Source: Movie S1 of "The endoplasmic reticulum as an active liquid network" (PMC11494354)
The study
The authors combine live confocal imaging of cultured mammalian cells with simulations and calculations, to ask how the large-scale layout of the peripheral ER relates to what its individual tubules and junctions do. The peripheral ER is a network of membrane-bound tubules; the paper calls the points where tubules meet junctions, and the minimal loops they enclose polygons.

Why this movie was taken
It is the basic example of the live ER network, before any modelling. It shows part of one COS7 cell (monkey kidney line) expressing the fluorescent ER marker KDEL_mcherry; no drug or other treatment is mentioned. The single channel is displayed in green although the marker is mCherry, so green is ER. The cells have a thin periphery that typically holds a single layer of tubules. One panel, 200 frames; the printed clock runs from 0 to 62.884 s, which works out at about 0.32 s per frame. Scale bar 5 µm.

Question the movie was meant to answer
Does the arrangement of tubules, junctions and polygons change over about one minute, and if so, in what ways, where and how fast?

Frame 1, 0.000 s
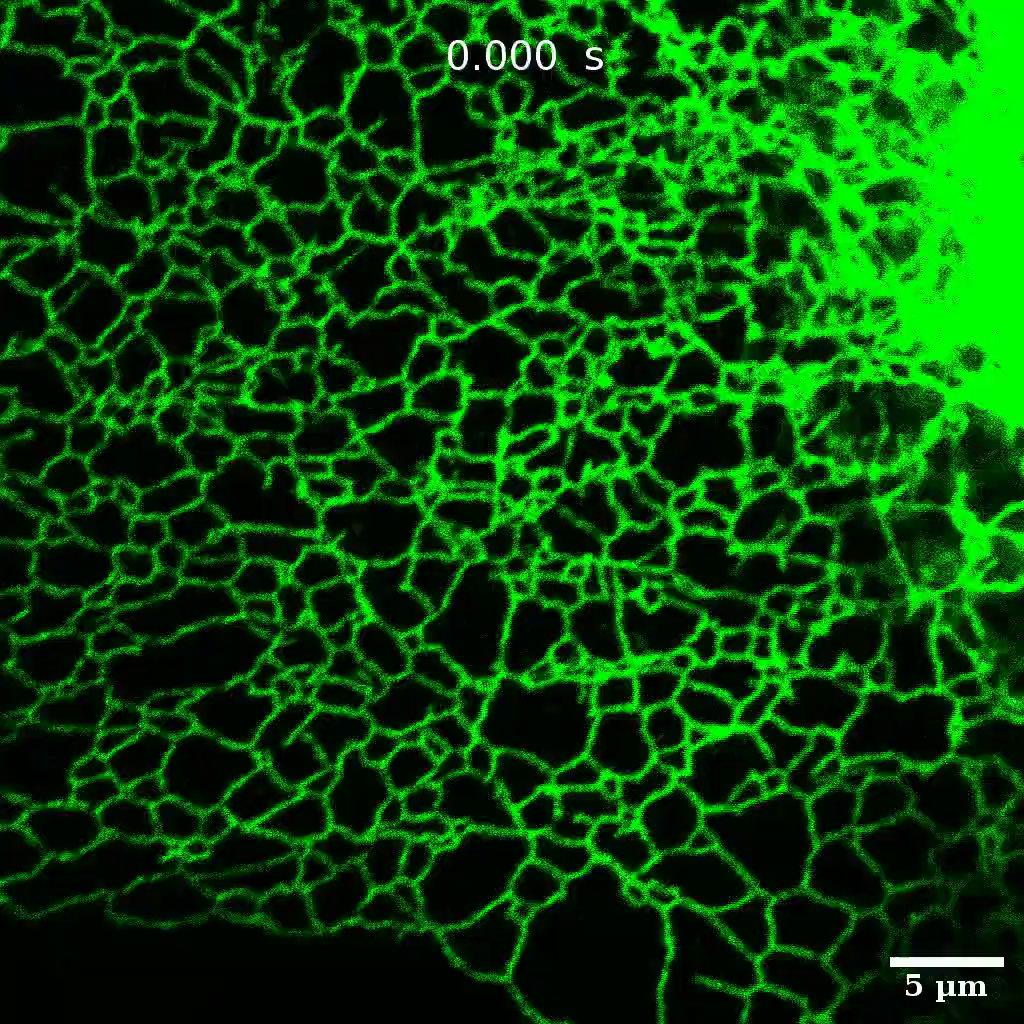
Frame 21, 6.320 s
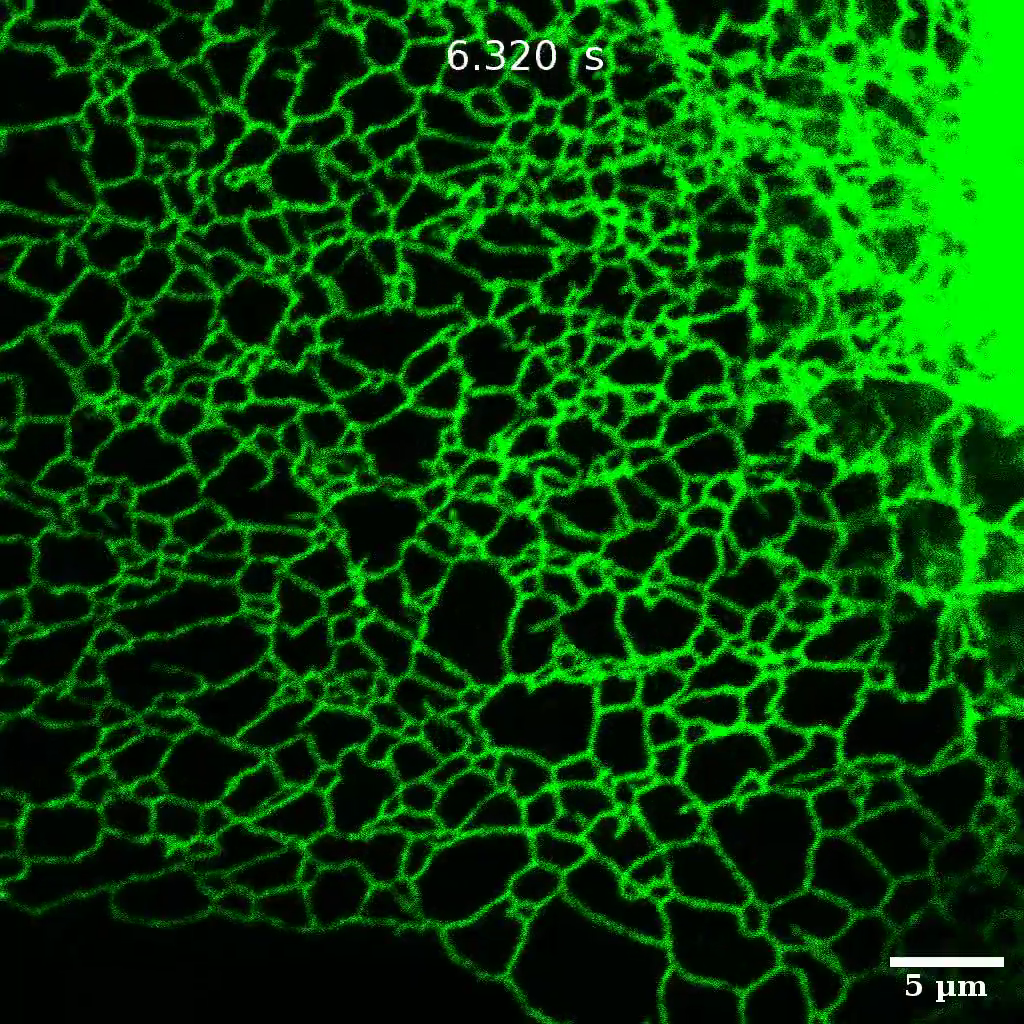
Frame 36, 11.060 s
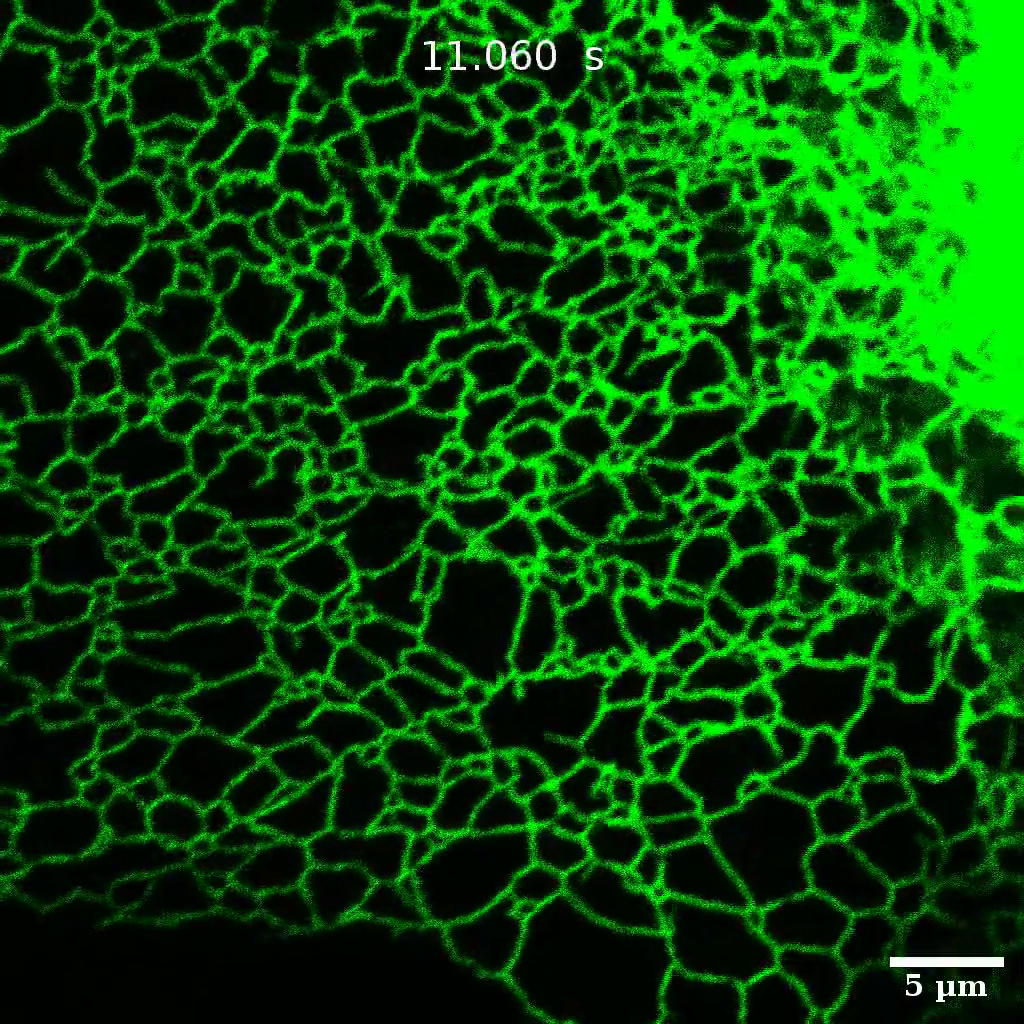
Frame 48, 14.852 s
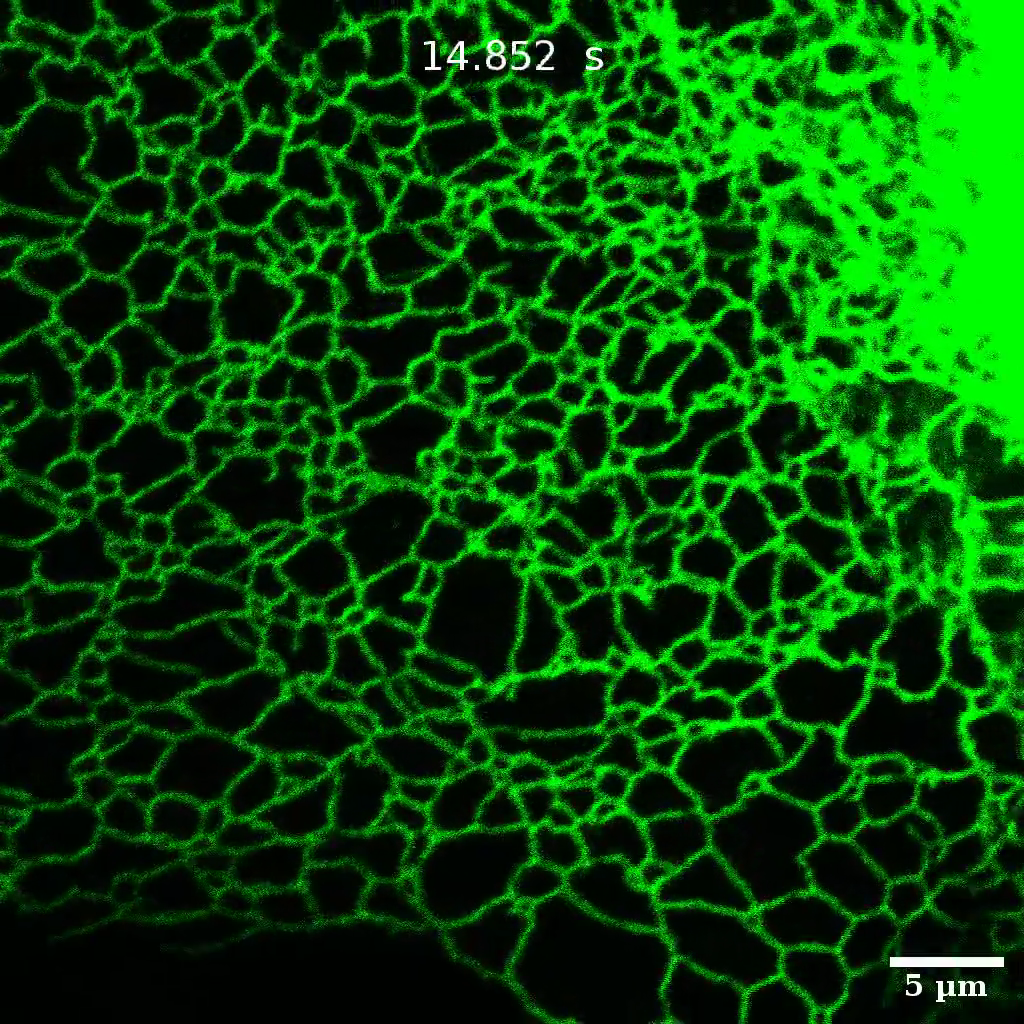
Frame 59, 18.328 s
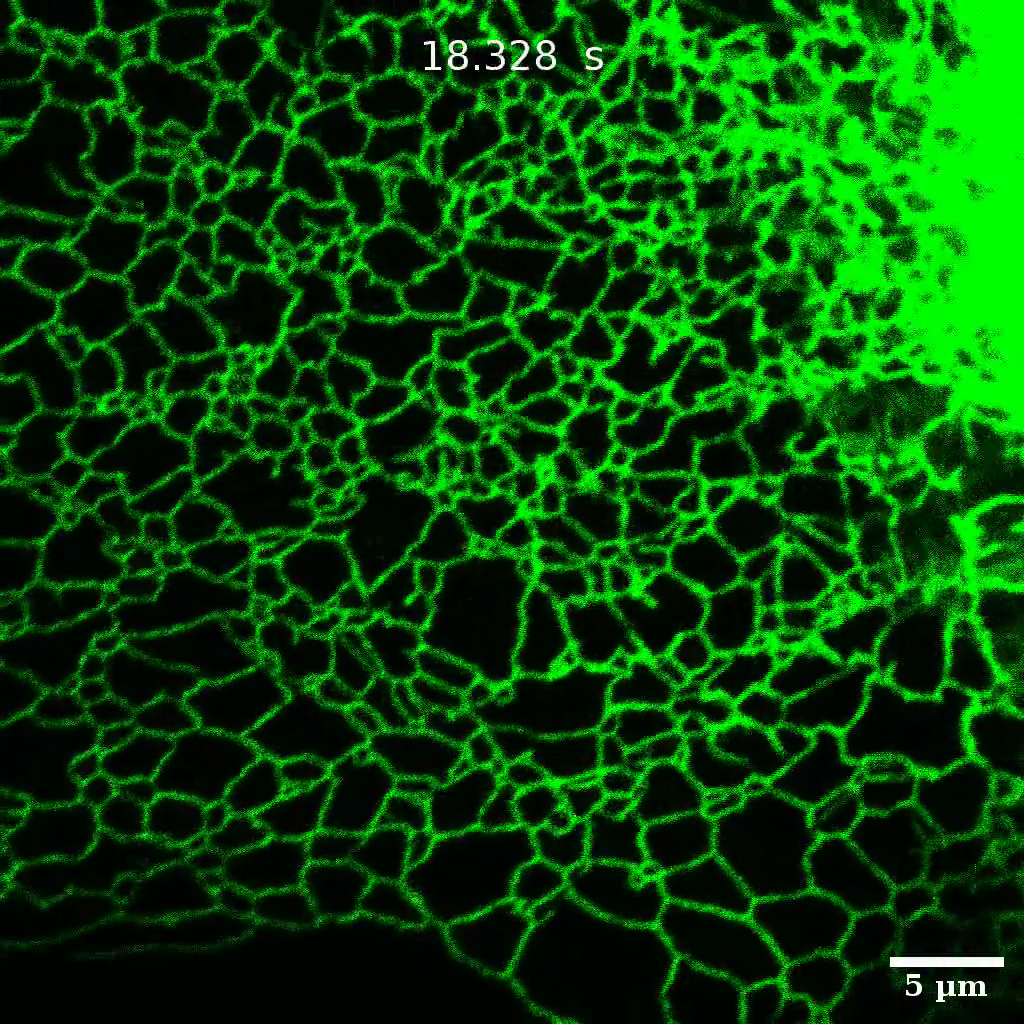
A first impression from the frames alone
Network memory fades more and more slowly, so turnover does not look like a single random rate. From the summary's measurements, the tubule pattern's correlation with itself is about 0.66 after 6 s, 0.47 after 16 s and 0.2 after a minute. Calculated from these values, the apparent decay time lengthens from about 29 s between 6 and 16 s to about 50 s between 16 and 60 s, where one exponential would keep it constant. Seen: quickly redrawn clusters sit beside shapes and free ends that hold for tens of seconds. Inference: there may be a fast and a slow population of tubules, or fast wobble of walls on top of slow topological change. The slow fraction could mark tubules anchored to microtubules, organelles or adhesions.

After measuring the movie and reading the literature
ER network forgets its shape ever more slowly
In one full-size cell, and less strongly in one small second clip, the web of ER tubules loses its pattern quickly over a few seconds and then ever more slowly. All four of the paper's one-rate simulated networks behave differently; why is not settled.

The limits first: this is one full-size cell and one small clip, and the last test counted against my first explanation.

The first reader noticed that the ER network seems to forget its layout ever more slowly. The pixels confirm it. With drift and uneven brightness removed and the saturated centre left out, correlation falls to 0.64 at 6 s, 0.43 at 16 s and 0.19 at 60 s; the decay time goes from 25 to 54 s. From a start near 9 s it rises smoothly. Skeletons agree, as do 3 of 3 time blocks and 55 of 56 tiles. The clip S5 starts the same way but hardly slows after 8 s.

The paper's simulations have one junction mobility and one tubule-spawning rate. In 4 of 4 panels memory is lost slowly at first, then faster, slowing only when little is left. Uneven polygon sizes therefore do not explain the cell. Nor do noise or jitter; added wall wobble does reproduce a fast start in the slow panel.

Wall tracking partly supports wobble: real walls wander subdiffusively up to 20 s, whereas walls in the fast simulated panel slide steadily. But two results count against it as the whole answer. Walls that could be tracked wander too little. And when I followed holes and junctions instead of pixels, their survival also dropped quickly and then slowed, so rewiring itself probably runs at mixed rates, unless segmentation flicker contributes.

The reader's fast and slow populations therefore remain possible, though not shown. Patches do differ persistently: tile rates in the two halves of the movie agree (rho 0.72, partial 0.48), and still do across a 22 s gap (0.67, partial 0.44), unlike 16-tile simulated controls. Brighter, denser patches change faster. Mixing single-rate tiles cannot produce the overall stretching, so any mixture must lie within tiles. Anchoring to microtubules, organelles or adhesions is untested: there is no marker.

The paper partly contains this. Fig 4B shows steep-then-slow curves for 16 networks, and the Methods fit two exponentials but put the short one down to localisation and segmentation error. Fig 1 shows only snapshots and short events. Since displacement keeps growing for seconds, part of that fast phase is probably real motion. Subdiffusive tubules and location-dependent subpopulations are known in Vero cells (PMC8355327). What is left as new is modest: the form of whole-network relaxation against a one-rate model, and patch rates that persist. Tracking individual tubule births and deaths in more cells, with a microtubule marker, would settle it.

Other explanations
(a) Distinct fast and slow tubule populations, the slow one anchored. For: double exponential fits well; junction and hole survival slow too; 6% of pixels are tubule for over 80% of the movie; pinning lengthens late decay in S4. Against: decay time rises smoothly; it rises within 55 of 56 tiles; averaging single-exponential tiles gives beta 0.94. Fine-scale mixing inside a tile is not excluded. No marker for microtubules, organelles or adhesions. ~30%.
(b) Drift, noise, bleaching, static background, saturation. Drift and background distort the raw curve (full frame 0.43 at 60 s), but the effect survives correction; noise and jitter controls fail to make it. ~5%.
(c) Geometry alone: big polygons outlive small ones. Present in the simulations, which do not show the effect. ~5%.
(d) Patch differences are only density, brightness or depth. Largely correlated (brightness rho -0.71, hole size +0.45); partial rho 0.44-0.48 remains. Unresolved tubules in bright patches could still explain part.
(e) Localisation and segmentation error make the fast part (the paper's reading). A one-frame drop is partly that, but MSD and mismatch keep growing for seconds. ~10%.

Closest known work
Nearest opened: PMC8355327, Perkins 2021 (passages): established Vero ER tubules move subdiffusively (mean exponent 0.54), with subpopulations tied to cell position. Same: wall motion and heterogeneity. Differs: selected tubules, not whole-network memory; no liquid-network comparison; exponent here is higher, ~0.77.
PMC11494354 (source, opened): same two-time shape in Fig 4B and SI fit; differs in discarding the fast part.
PMC7094074 (opened, passages): plant ER review; remodelling around fixed nodes, persistency maps, small inherent oscillations. Other kingdom.
PMC5705721 and PMC10432226 (not opened; abstract openings only): ER tubule flexibility; COS7 ER heterogeneity and diffusion.
Left as new, as far as 7 searches show: the shape of whole-network relaxation against single-rate simulations, and patch rates that persist.

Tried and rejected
A check returned no output and was redone as checks. Raw full-frame correlation rejected: static bright region inflates it. Block-shuffled occupancy null not used as proof: it destroys long memory by design. One-diffusivity power law alone fits less well (0.023). Block lag labels printed in a check were wrong; true lags are given here. S4 has 100 s pin lifetimes, so it is a loose match to 63 s. My first reading, wobble on top of slow one-rate rewiring, was weakened by a check. The fast simulated panel also slows late, once correlation is below ~0.25 (hole and junction survival below ~0.2), so late ER slowing at that level is not diagnostic; the difference lies above it. Simulation tile nulls have only 16 tiles per panel; 16-tile subsamples of the ER give rho 0.40-0.89, against -0.31 and -0.14.

